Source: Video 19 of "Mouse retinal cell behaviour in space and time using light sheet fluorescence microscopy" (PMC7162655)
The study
The authors set up light-sheet fluorescence microscopy of the mouse eye, fixed and live, and apply it to normal retinal vessels and to disease models. One is oxygen-induced retinopathy (OIR): pups are kept in 75% oxygen from P7 to P12, then returned to room air.

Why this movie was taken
It is part of the live imaging of the OIR retina, in regions the text describes as away from the vascular tufts. mT/mG x Cdh5(PAC)-CreERT2 mice were given tamoxifen at P13-P15 so that endothelial cells express GFP (green; in the mT/mG line it is membrane-targeted). Retinas were normally imaged at P17: dissected, cut into quarters, embedded in 1% low-melting agarose and kept in medium at 37 °C. Single panel; the paper's live movies are maximum intensity projections with drift correction and background subtraction. One image per minute; the printed clock (read as h:min:s) runs from 00:00:00 to 02:22:00. Scale bar 10 µm. Videos 19 and 20 have near-identical captions, so which region this is remains slightly unsure.

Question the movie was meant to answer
How do endothelial cells and vessels in the OIR retina behave over a couple of hours?

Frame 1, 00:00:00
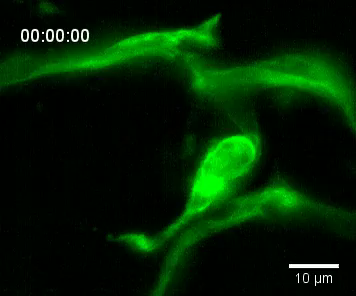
These are endothelial cells of the mouse retina, seen by membrane-targeted GFP switched on through Cdh5-CreERT2; the neurons, glia and pericytes around them are not seen. Endothelial cells normally form continuous, junction-sealed tubes, remodelled by VEGF-guided sprouting, Notch signalling and flow. In OIR, hyperoxia lowers VEGF and capillaries regress; back in room air the underperfused retina becomes hypoxic, and VEGF drives both orderly regrowth and misdirected tufts. At P17, usually near the peak of that response, the movie asks how individual cells and vessels move over two hours. The explant has no blood flow, so any movement is not driven by perfusion.

The network here looks thin and in the midst of remodelling. Two upper segments meet at a narrow, faint link, and one ends beside it in a forked tip, which could be a sprout or a retracting end. Between the vessels lies a teardrop-shaped cell with a body about 20 µm long. Its dimmer oval is probably the nucleus, and the intense patch beside it probably Golgi or endosomal membrane. It extends a thin process ending in a swollen, pointed foot, while faint strands run from its rounded end through a dim film of signal toward the upper vessel. It may be migrating, sprouting or detaching, or be what is left of a bridge between the vessels; one frame cannot say which.

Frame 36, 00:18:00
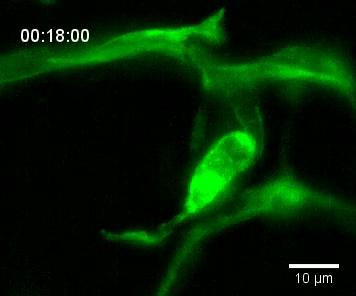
The isolated endothelial cell is reorganising its contents rather than travelling. Its intense membrane-GFP patch spreads through the tapered end, which becomes fuller and blunter, while the process beyond it thins and the swollen foot flattens into a slender strip. A second bright cap forms at the rounded end, beside the dimmer, probably nuclear oval. Membrane and cytoplasm are probably being drawn from the process toward the body, perhaps by actomyosin contraction, or the cell may be rotating in a projected view. The foot's tip stays nearly in place, so this is not yet retraction or migration.

The strands toward the upper vessel sharpen, and a faint thread about 10 µm long becomes visible above the bulge on the lower vessel. It does not grow out from the bulge: a separate upper piece shows by about 2 minutes and joins a stub on the bulge by about 6 minutes, while the upper right vessel shifts by nearly 1 µm. An existing strand settling into view therefore fits better than a filopodium extending, although VEGF-induced filopodia can lengthen this fast. The forked tip and narrow vessel link persist, giving no sign of sprouting or regression there.

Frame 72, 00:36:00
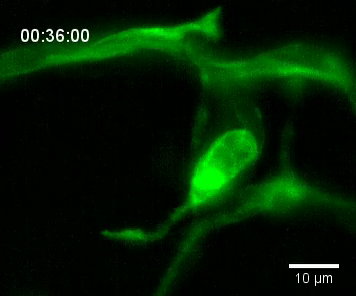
The isolated endothelial cell is pulling its contents into a more compact body while its foot stays anchored. The intense membrane-GFP patch, spread through the tapered end at 18 minutes, condenses into a rounded mass, consistent with Golgi or endosomal membrane gathering beside the nucleus. The bright cap at the opposite end fades to a thin rim, so it was transient. The body's tapered end withdraws by 1-2 µm, but the foot's tip hardly moves, and the process between them lengthens and fills out. This argues against the process simply draining into the body, as I suggested earlier; cortical contraction against an adhesive foot, or slight rotation, fits better.

The thread from the lower vessel's bulge gradually becomes thicker and more distinct, pointing toward a faint spur beneath the upper vessel. It now looks broad for a single filopodium and may be a sprouting process or a thin remnant bridge coming into focus. No contact is visible. The forked tip and vessel link persist.

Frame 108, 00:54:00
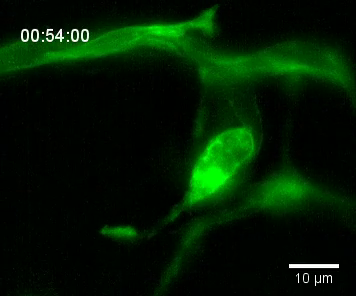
The isolated endothelial cell is thinning the tether between its body and its anchored foot, while both ends hold their positions. The process dims gradually, most clearly after about 45 minutes, leaving only a faint strand just behind the foot. The foot gathers into a blunter, compact piece about 7 µm long. Membrane and cytoplasm are probably moving out of the neck into the foot and perhaps the body, as when a process is stretched or begins to pinch off. A faint connection remains, so separation is not shown, and part of the neck could be leaving focus.

In the body, the intense patch loses its round outline and spreads slightly toward the tapered end, while the membrane around the probable nucleus becomes uneven and beaded. Fine, straight threads from the rounded end toward the upper vessel become clearer, resembling filopodia or retraction fibres.

The thread from the lower vessel fades as its bulge blurs, so its earlier thickening may have been partly focus rather than growth. The forked tip and vessel link persist.

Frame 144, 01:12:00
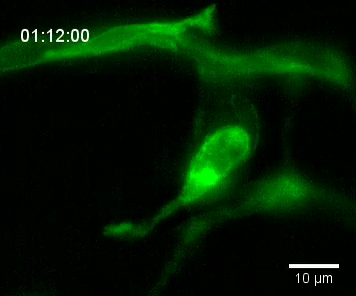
The isolated endothelial cell is refilling the tether to its foot, so the neck I thought might be pinching off was still a continuous process. The tether stays thin, faintest near the foot, until just after 1 h. Membrane-GFP then fills it outward from the body, reaching the foot by about 1 h 9 min and forming a continuous, bent process by 1 h 12 min. The foot meanwhile dims and loses its compact outline, so membrane probably enters the neck from both ends, by cytoplasmic flow or vesicle transport along microtubules. Part of the neck returning to focus could add to the effect.

The foot's tip stays within about 1 µm of its earlier position, so the cell is redistributing material without clear advance. In the body, the intense patch becomes smaller, while the darker, probably nuclear area shrinks and its beaded rim smooths, consistent with the nucleus turning or membrane shifting over it.

The threads toward the upper vessel become fainter and less straight. The forked tip and vessel link persist.

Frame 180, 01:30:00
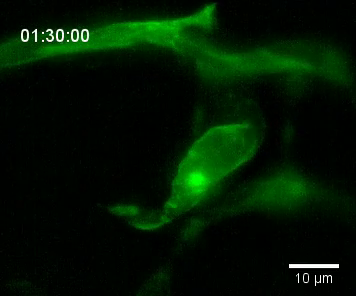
The isolated endothelial cell has switched from redistributing material to changing shape: its body spreads into the process, which shortens and folds. The tether first broadens (to about 1 h 18 min), then looped, wrinkled membrane gathers at the neck from about 1 h 20 min. By 1 h 30 min the tapered end has advanced 3-4 µm and absorbed much of the neck. Body membrane and cytoplasm are probably pushing into a process too narrow to take them smoothly, buckling its surface; active actin ruffling could look similar.

The foot, anchored until now, swings sideways about 4 µm and a faint spike appears at its tip, so its adhesion has probably loosened while it probes. The body dims more evenly, and the intense patch condenses to a compact spot, consistent with Golgi clustering. The rounded end turns angular and bulges about 1 µm the other way, with a second membrane contour outside the first from about 1 h 24 min, so the cell is spreading at both ends rather than migrating. Beyond it, the threads gather into crumpled flecks from about 1 h 15 min that fade by 1 h 30 min, probably collapsing filopodia or retraction fibres.

The lower vessel's branch beneath the cell fades from its far end until it is almost lost, and a broad profile appears there at about 1 h 28 min. Regression or a shift in depth could explain the fading. The forked tip and vessel link persist.

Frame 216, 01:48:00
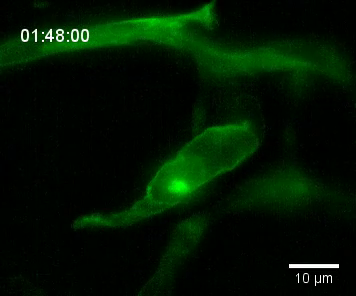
The isolated endothelial cell now extends toward its foot, turning the folded process into a broader, nearly straight leading arm. Until about 1 h 39 min the body bulges into the neck, its membrane folds shift while the foot holds, and the rounded end swells about 1 µm further. The bend then opens abruptly: the tip moves about 5 µm by 1 h 42 min and about 4 µm more, slowing, by 1 h 48 min, while the rounded end draws back by 1-1.5 µm. This jump suggests a release of adhesion and stored slack, probably aided by cytoplasm pushed from the body or actin-driven protrusion, so the earlier folding was not lasting retraction.

The intense patch shifts about 4 µm the same way and lies ahead of a darker, probably nuclear region, consistent with Golgi-forward polarity. The rounded end finishes near where it began, so the cell elongates without yet translocating.

A broad, tapered membrane profile advances along the faded branch beneath the cell at about 1.2 µm per minute and meets the branch's remaining end by about 1 h 38 min, leaving a continuous branch 5-6 µm wide where a strand of about 2.5 µm had been. A reopening lumen or an endothelial body sliding along an existing path would look like this, but so would a tilted vessel drifting into the imaged depth. The forked tip persists.

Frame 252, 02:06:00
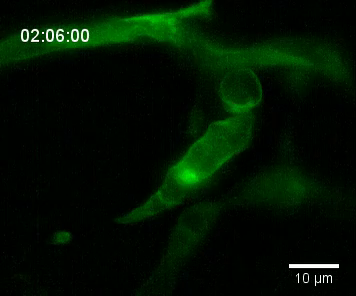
The isolated endothelial cell breaks off its foot and then throws out a large bleb at the opposite end. The process narrows to a thread by 1 h 54 min and is severed by 1 h 56 min, leaving a fragment about 5 µm long and 3 µm wide. The fragment springs about 4 µm outward by 1 h 57 min, and the arm recoils about 5 µm the other way by 2 h 3 min. Recoil on both sides points to stored tension that tore a weak neck, with the foot held by something elastic or pulled by an unseen neighbour. My earlier reading of this arm as leading, with Golgi-forward polarity, now looks doubtful.

Between 2 h 1 min and 2 h 2 min, within one image interval, a sphere about 8 µm wide appears toward the upper vessel, where a faint arc lay earlier; its thin rim looks complete by 2 h 3 min. By 2 h 6 min the body has narrowed from about 11 to 9 µm and its intense patch has shifted about 3 µm toward the sphere, consistent with contraction driving fluid into membrane detached from its actin cortex. Bleb expansion elsewhere takes about 10-30 s [PMC4632591], which fits this speed. Such blebs occur in migrating, stressed and dying cells; fragment loss makes injury or early apoptosis plausible, but neither is shown.

The thread above the lower bulge has shrunk to a bead that slides about 3 µm toward the bulge. The forked tip persists, while the vessel link dims.

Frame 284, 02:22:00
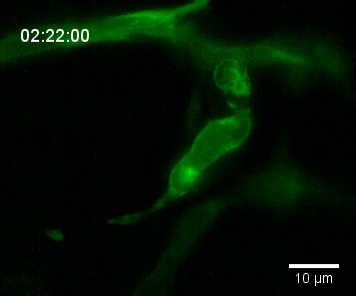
The isolated endothelial cell is now coming apart at both ends. The first bleb keeps its size and dense basal crescent until about 2 h 11 min; a second, smaller bleb then buds from its far side by 2 h 14 min. As this one grows to about 6 µm, the first collapses into crumpled membrane, probably because its fluid moved across while cortex reassembled or its membrane folded. By 2 h 22 min the connection to the body has narrowed to scraps across a gap of about 4 µm, so the bleb is nearly or fully detached.

At the opposite end, the arm sends a fine spike about 3 µm toward the lost fragment by 2 h 10 min and withdraws it by 2 h 16 min. Its neck then thins to a thread with a swollen tip, resembling the neck before the first fragment broke off.

The body keeps shrinking, losing about a fifth of its projected area since 2 h 6 min, though it has not rounded up. Blebs usually retract within 1-2 min [PMC4632591], and in cultured stem cells apoptotic blebs retracted more slowly than healthy ones, some not within 6 min [PMC6414319]. A bleb that holds its size for about 9 min in a shrinking cell therefore makes injury or apoptosis more likely, although material passed into the blebs explains part of the loss and nuclear condensation cannot be seen.

The connected vessels and forked tip nearly hold their positions, with no evident sprouting or regression.

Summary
Retinal endothelial cells form junction-sealed tubes, and in OIR, hypoxia-driven VEGF makes them regrow and remodel. Here, membrane-GFP shows a vessel network that largely keeps its layout while one isolated cell beside it changes shape and then fragments.

For about 75 minutes this cell kept its body and foot nearly in place. Its tether thinned by 54 min and refilled by 1 h 12 min, while an intense patch, possibly Golgi or endosomal membrane, spread and condensed. From about 1 h 18 min the body spread into the tether, which folded, then straightened abruptly around 1 h 42 min as the tip advanced. The arm narrowed and tore by 1 h 56 min, the fragment and the arm recoiling apart, so the neck was probably under tension. Within one minute, by 2 h 2 min, an 8 µm bleb appeared at the opposite end; a second budded from it by 2 h 14 min, and by 2 h 22 min these were nearly or fully detached. The body lost nearly 40% of its projected area from 2 h 1 min on. Injury or early apoptosis is plausible but unproven.

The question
The movie answers this partly. It shows that over two hours a single endothelial cell can be far more dynamic than the vessels around it: it rearranges membrane (0 to 1 h 12 min), elongates (1 h 48 min), then sheds material at both ends (2 h 22 min). Most connected vessels keep their layout, and their slow, uneven shift of up to about 2 µm looks like tissue drift. The exception is the branch beneath the cell, which fades almost completely and is then re-entered by a broad profile advancing about 1.2 µm per minute (1 h 28 min to 1 h 38 min); lumen reopening, cell movement and a change in depth all fit. A thread above the lower vessel also shrinks to a bead. Overall signal falls by about half, probably from bleaching and focus change, which leaves the thin strands and vessel link uncertain. In the companion OIR movie (Video 20), one labelled cell rounds into a compact ball between about 1 h 45 min and 1 h 52 min while its neighbours stay in place, so this cell's collapse may not be unique. With so few cells, no blood flow and no matched healthy control, the movie cannot show whether such behaviour is typical of OIR or caused by explant stress or illumination.

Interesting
1. The cell breaks at one end about 6 minutes before blebbing at the other. Lost tension or membrane damage could trigger contraction and blebbing, or both could reflect one death programme. The sequence is clear; the cause is uncertain. Annexin V, a caspase reporter and a membrane-impermeant dye would separate these, and lower light doses would test phototoxicity.

2. Faint strands and an arc link the rounded end to the upper vessel from early on, and the bleb later fills that space. The cell may be a remnant of a regressing bridge, sitting in an empty basement-membrane sleeve. In hyperoxia-treated mouse retinas with endothelial apoptosis blocked, regression left isolated endothelial clusters often linked by empty collagen IV sleeves, and these later migrated and reconnected [PMC7410052]. That this cell is a counterpart able to die is a guess; collagen IV staining after imaging would test it. The cell's endothelial identity, inferred from Cre labelling, should be checked with ERG and, to exclude a rare labelled blood cell, CD45.

3. The intense patch shifts toward the foot, then back as the bleb forms. It could report Golgi polarity or simply cytoplasmic flow; I am moderately sure it is internal membrane. Imaging a Golgi marker with a nuclear dye would decide.

